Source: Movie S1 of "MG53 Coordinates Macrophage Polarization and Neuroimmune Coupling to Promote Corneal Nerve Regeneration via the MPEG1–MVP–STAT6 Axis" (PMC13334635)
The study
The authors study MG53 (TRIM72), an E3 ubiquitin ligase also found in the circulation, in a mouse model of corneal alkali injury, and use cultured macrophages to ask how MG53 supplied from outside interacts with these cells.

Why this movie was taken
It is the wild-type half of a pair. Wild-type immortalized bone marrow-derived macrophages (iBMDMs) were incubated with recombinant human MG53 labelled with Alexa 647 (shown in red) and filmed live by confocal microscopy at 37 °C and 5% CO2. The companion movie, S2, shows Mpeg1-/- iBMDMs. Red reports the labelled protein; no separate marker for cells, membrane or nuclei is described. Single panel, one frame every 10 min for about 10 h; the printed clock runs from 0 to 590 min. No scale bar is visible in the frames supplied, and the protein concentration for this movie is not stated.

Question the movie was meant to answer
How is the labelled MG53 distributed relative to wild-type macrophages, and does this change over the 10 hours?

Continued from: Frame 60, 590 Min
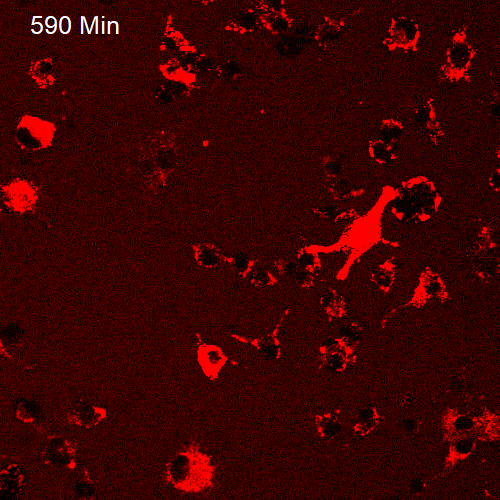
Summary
Wild-type macrophages steadily took labelled MG53 from the medium and stored it mostly in packets. At 0 min their membranes excluded nearly all of it, and the cells appeared as dark silhouettes. By 60 min a few cells held puncta, and by 150 min most did, often beside or around a dark, probably nuclear, region. This fits endocytosis or macropinocytosis feeding endosomes and lysosomes, with cargo arriving faster than the dye was lost. Bright, cell-associated signal covered about 1% of the field at 150 min, 3% at 270 min and 6% at 590 min, with no plateau, while the medium stayed equally bright. Some macrophages probably also captured MG53-bearing aggregates.

Loading stayed uneven. One central macrophage became nearly solid by 220-230 min, crawled by 270 min, then repeatedly extended and withdrew arms, probably through actin-driven protrusion and actomyosin contraction. Loaded cells kept moving, and at least seven appeared to divide with cargo aboard, near 190, 250, 290, 360, 390, 460 and 540 min. At 590 min a broad macrophage had rounded up, possibly for mitosis.

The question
MG53 goes from almost wholly outside the macrophages to both outside and cell-associated, mainly as puncta that accumulate over hours. The frames at 0, 60, 150 and 270 min show this change clearly, and 440-590 min show that it continues, with dark, probably nuclear, regions far below the medium throughout. Grains carried through crawling, reshaping and division indicate that much of it is internal.

The movie answers the question partly. Without membrane or organelle markers, surface-bound and internal protein, or endosomes and lysosomes, cannot be fully separated. Saturation hides any cytosolic release in the brightest cells, and the dye may outlast intact MG53.

In the companion movie, Mpeg1-/- macrophages also gather MG53 into puncta, so Mpeg1 is not strictly required for uptake. They do so later and far less: bright signal covers only about 0.6% of that field near the end, despite similar medium brightness and many more cells. One field per genotype, at different cell densities, cannot assign this to Mpeg1. Loss of perforin-2 did reduce fluid-phase and antigen uptake in immature dendritic cells (PMC13187254), so weaker uptake, not only altered cytosolic escape, is a plausible reading.

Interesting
1. Neighbouring macrophages sharing the same medium load very differently. They may differ in macropinocytosis, receptors, captured aggregates, degradation or membrane damage; the brightest cell lay beside bright aggregates early on, and one merged into it by 200 min. The difference is clear; its cause is unknown. Co-feeding labelled dextran and a control protein, with a viability dye and unsaturated imaging, would separate general uptake from MG53-specific uptake or injury.

2. Loaded macrophages appear to divide, with grains in both presumed daughters (clearest at 250, 290, 360, 390, 460 and 540 min). Division could dilute the stores and pass them on, possibly unequally. I am fairly confident of division, but not of unequal sharing. A DNA marker and three-dimensional tracking of signal per daughter would test both.

3. The lower-right macrophage keeps two dark regions paired from about 110 to 590 min, surrounded by grains. It may be binucleate, through fusion or failed cytokinesis; confidence is moderate. Nuclear and membrane labels would confirm it, and movies without MG53 would show whether such cells are simply common in this line.

